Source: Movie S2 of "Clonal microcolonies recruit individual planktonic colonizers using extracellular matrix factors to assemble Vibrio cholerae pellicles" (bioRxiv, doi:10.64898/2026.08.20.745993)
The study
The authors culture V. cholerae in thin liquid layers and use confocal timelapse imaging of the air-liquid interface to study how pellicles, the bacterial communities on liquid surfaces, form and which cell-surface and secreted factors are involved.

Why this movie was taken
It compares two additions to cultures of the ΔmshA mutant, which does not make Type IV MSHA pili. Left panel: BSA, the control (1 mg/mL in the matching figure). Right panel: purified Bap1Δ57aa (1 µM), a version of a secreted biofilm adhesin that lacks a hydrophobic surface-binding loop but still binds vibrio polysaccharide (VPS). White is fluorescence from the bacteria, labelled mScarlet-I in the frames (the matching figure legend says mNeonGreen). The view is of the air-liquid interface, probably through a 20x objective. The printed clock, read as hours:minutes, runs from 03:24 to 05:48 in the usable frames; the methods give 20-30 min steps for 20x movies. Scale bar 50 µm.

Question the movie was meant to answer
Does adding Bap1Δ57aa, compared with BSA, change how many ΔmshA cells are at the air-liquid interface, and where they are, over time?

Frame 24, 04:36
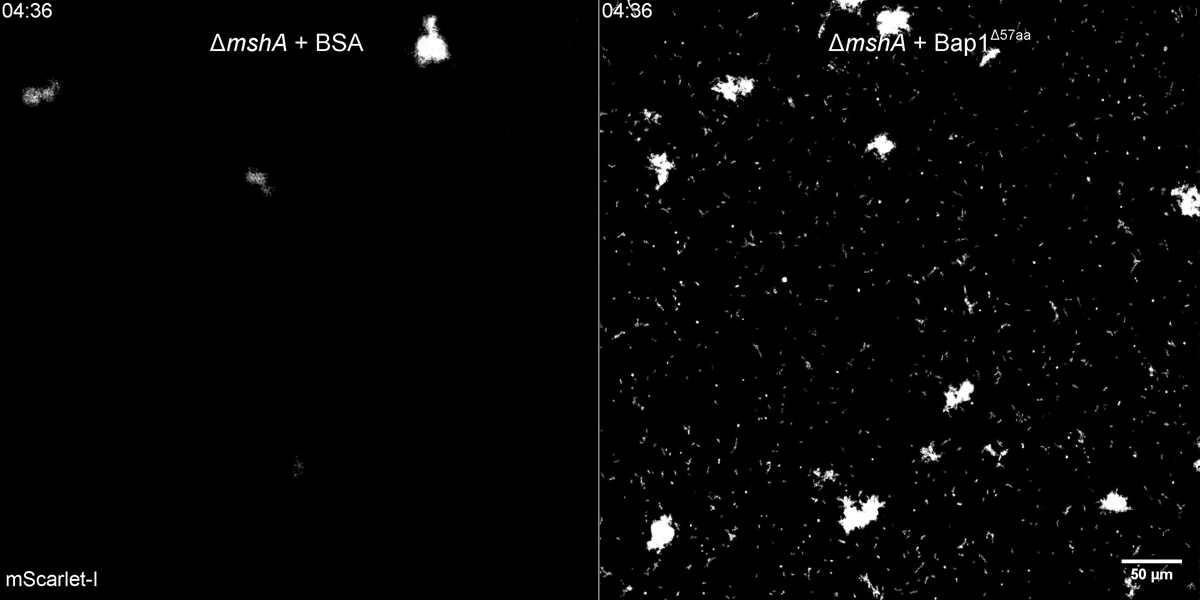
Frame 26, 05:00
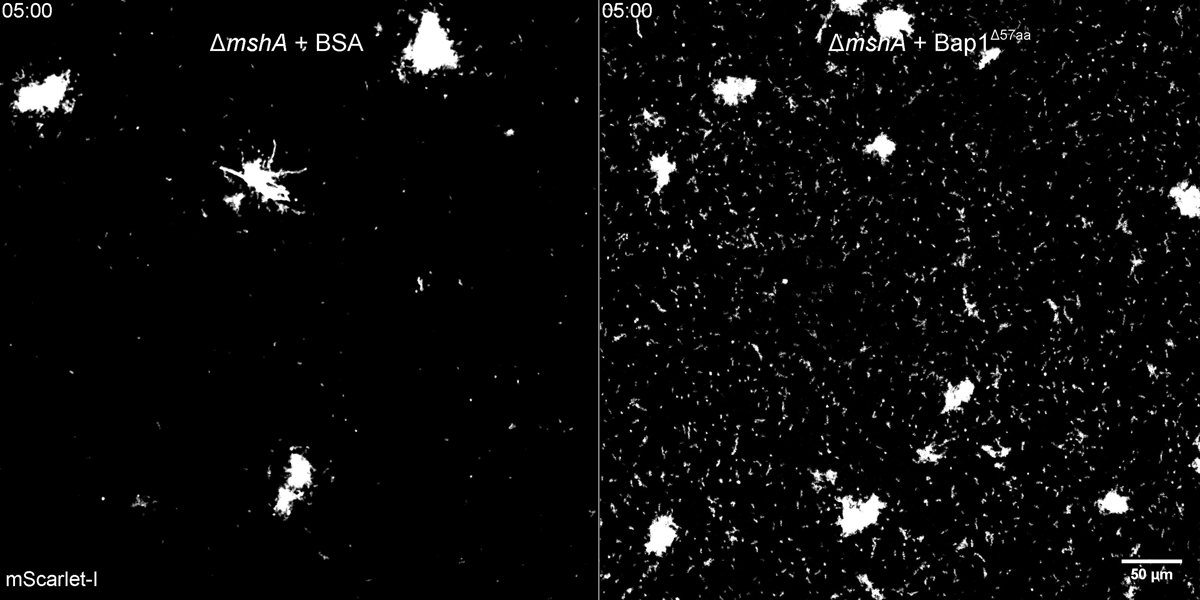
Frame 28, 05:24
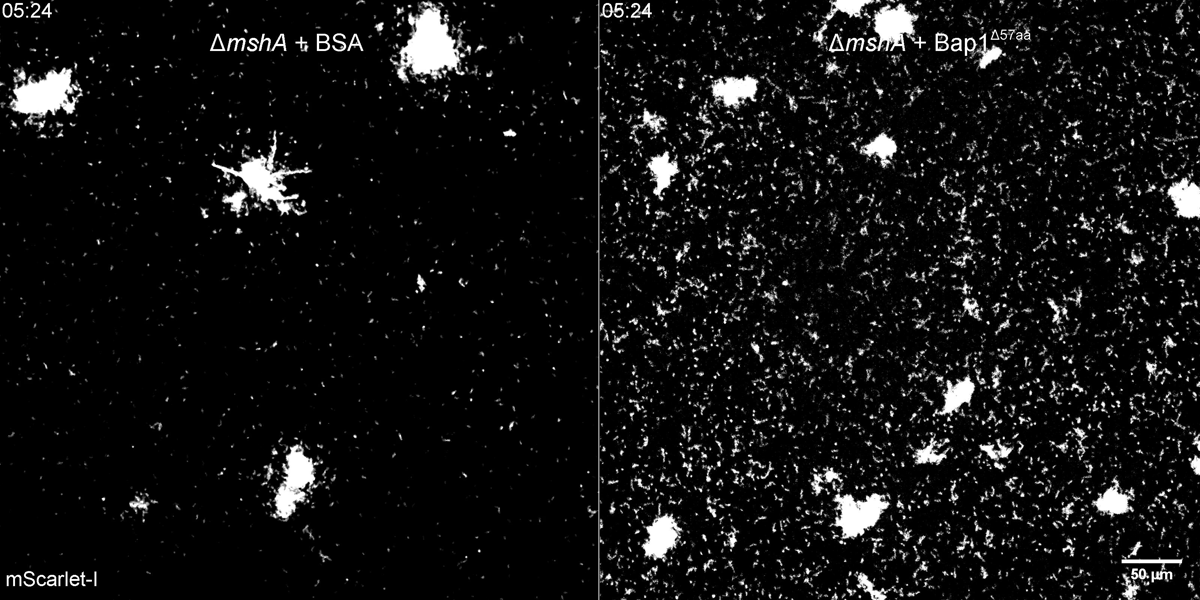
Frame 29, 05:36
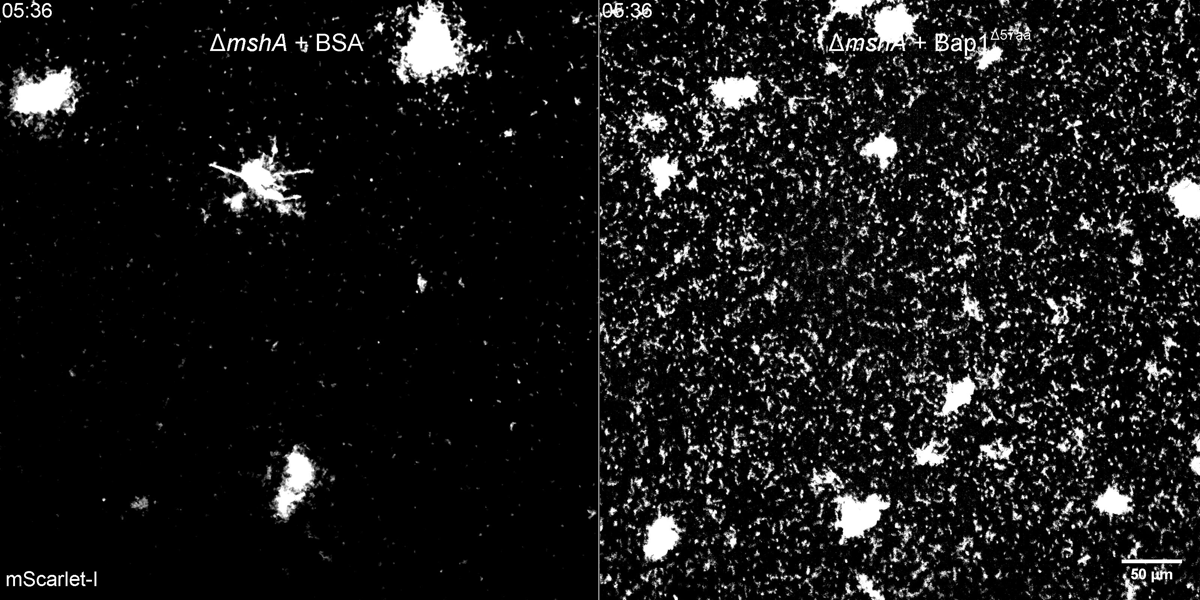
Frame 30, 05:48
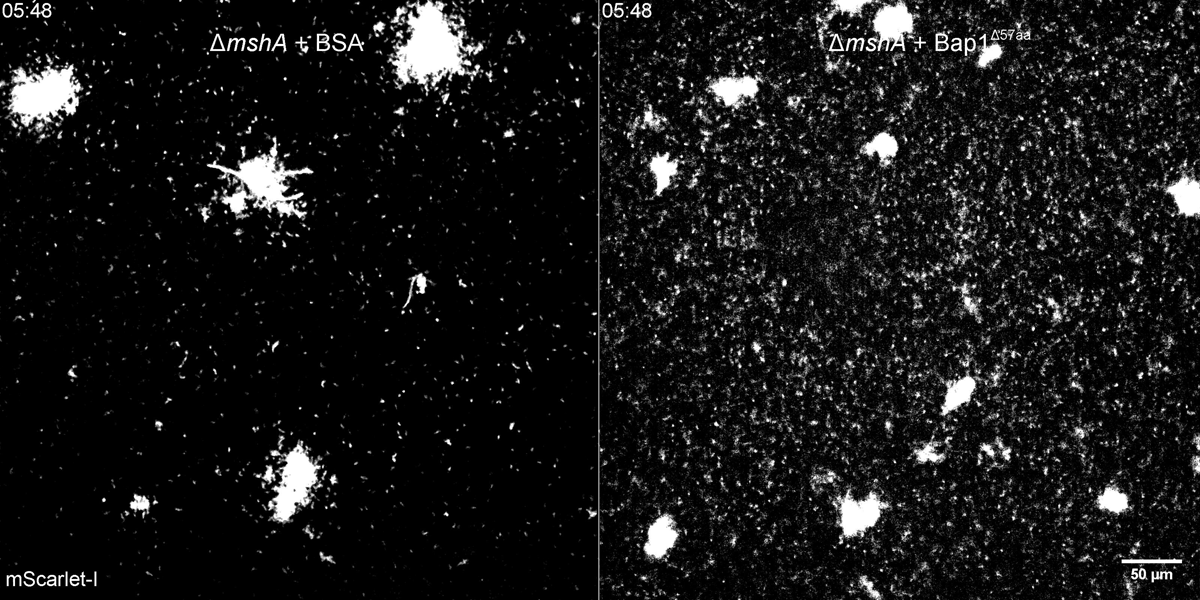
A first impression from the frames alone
Control cells colonize the interface around existing clusters first, a gradient nearly absent with Bap1Δ57aa. Seen: from 05:00 the scattered control cells are two to three times denser within 5 to 30 µm of a cluster than beyond 60 µm, and small groups fringe the clusters by 05:48. The protein-treated layer is almost equally dense near clusters and far from them. Inference: clusters may condition nearby interface with their own Bap1 or RbmC, so that uniform added protein removes the need for a local source. Shed daughters that re-attach nearby are the main alternative. If the first reading holds, early clusters would be nucleation centres for pellicle spread without MSHA. Known from other work: purified Bap1 recruits bystander cells on solid surfaces (PMC3161981).

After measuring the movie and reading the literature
Unpiliated cells settle first beside existing cell clusters
In one filmed field, cholera bacteria that lack MSHA attachment pili settle on the liquid surface mostly close to existing clusters, and in a second field with a sticky matrix protein added everywhere this preference is not detectable, which the source paper itself reports and explains.

What cannot be tested here comes first. The movie has one colour, one field per condition and no adhesin signal, so it shows a pattern and not its cause.

V. cholerae lacking MSHA pili attach poorly to the air-liquid interface. In the BSA field, the few cells that attach are concentrated around existing microcolonies. At 05:00 I counted 81 spots 5-30 µm from a cluster and 74 in the much larger area beyond 60 µm, a 7.6-fold density ratio; by 05:48 it was 2.3 (221 against 331). All five frames exceed random shifts (p<=0.002). Leaving out the first 10 µm keeps the effect, at 5 of 5 clusters until 05:36 and 4 of 6 at 05:48. In the Bap1Δ57aa field the ratios are 1.06-1.12, inside chance in all five frames. The observation is confirmed, with corrections: the halo precedes 05:00 and is then stronger than "two to three times". Dips in the BSA panel (frames 24 and 29) make exact ratios unreliable, and frame 24 shows no halo because nearly all cells are lost.

In Movie S4, 17 of 18 static ΔmshA cells pre-cultured for 5 h and spiked in lie within 30 µm of WT colonies, a quarter of the area (p=0.02). They were added separately, so they are not daughters of those colonies. The 3 h (2 of 5) and 7 h (1 of 1) panels are too sparse to support this. WT in Movie S1 is flat late but mildly above chance in three sparse early frames.

The paper already reports this. Fig 2C plots this experiment, and the text gives a more than 3-fold fall with BSA against about 1.5-fold with Bap1Δ57aa, citing this movie. Their residual gradient with protein is larger than mine. Fig 1F shows the halo without additions. Fig S1C mixes red and green cells and finds both around single-colour colonies. Cells lacking both adhesins are rescued by neighbours or by Bap1Δ57aa; cells lacking VPS are not. The authors conclude that colonies coat nearby interface with Bap1/RbmC, which is the first reader's inference. Conditioning of surrounding surfaces was proposed in 2011 (PMC3161981).

What remains is small: I found no adhesin imaging around clusters, and the fading of the halo is not plotted in the figures I opened, but one field with focus swings cannot establish it. Real, well explained and already reported: a low score.

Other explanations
1. Shed daughters re-attach nearby (sole cause about 0.03; some contribution possible). For: growing rims; near-cluster persistence is higher in f27-29; in Fig S1C green cells look more numerous than red beside green colonies, but also beside red ones (by eye). Against: both colours surround single-colour colonies; 17 of 18 spiked-in static cells lie near colonies they did not come from. This movie has one colour and cannot test it.
2. Segmentation fringe or glow (about 0.03). For: within 5 µm density is about 200 per 10^4 µm2 in both panels. Against: at 10-30 µm, 1.9-5.8 in BSA and 1.03-1.09 with protein.
3. Focus or interface curvature (about 0.02). For: BSA dips in f24 and f29. Against: 5 of 5 clusters in different places.
4. Hydrodynamic trapping without adhesin (about 0.02). Against: ΔmshA ΔvpsL cells do not occupy the interface in co-culture.

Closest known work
Nearest: source preprint 10.64898/2026.08.20.745993 (opened): same movie, finding and explanation. Left as new: nothing but an unreplicated time course of the gradient.
PMC3161981 (opened), Absalon 2011: purified Bap1, not BSA, increases surface adhesion of bystander V. cholerae, and the authors envision biofilm-secreted Bap1/RbmC conditioning surrounding surfaces. Same: idea and BSA control. Differs: no distance profile or air-liquid halo in the passages read; there Bap1 also helped ΔvpsL cells, while here VPS is needed.
PMC10102183 (opened): Bap1/RbmC as double-sided tape with a VPS-binding β-propeller; mechanism, no peri-colony recruitment in the passages read.
PMC9561665 (abstract; text search in a check returned only references): RbmC and Bap1 in pellicle interfacial localization; no single-cell recruitment in the abstract.

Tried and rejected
Edge artefact: dropped 0-5 and 0-10 µm, result holds in 5 of 5 frames. Threshold: 30 and 100 agree in sign. Chance layout: p<=0.004 in 5 of 5 BSA frames, p>=0.15 in 5 of 5 protein frames. One dominant cluster: rejected, 5 of 5 (f26-29). Onset at 05:00: rejected. Longer stay near clusters as the whole cause: rejected; persistence near and far is similar in f19-26, while new spots are denser near clusters in f25-30 (12-min steps, position matching only). My first Movie S4 count used a wrong scale (16 px); repeated at 18 px with a shift test, same counts.

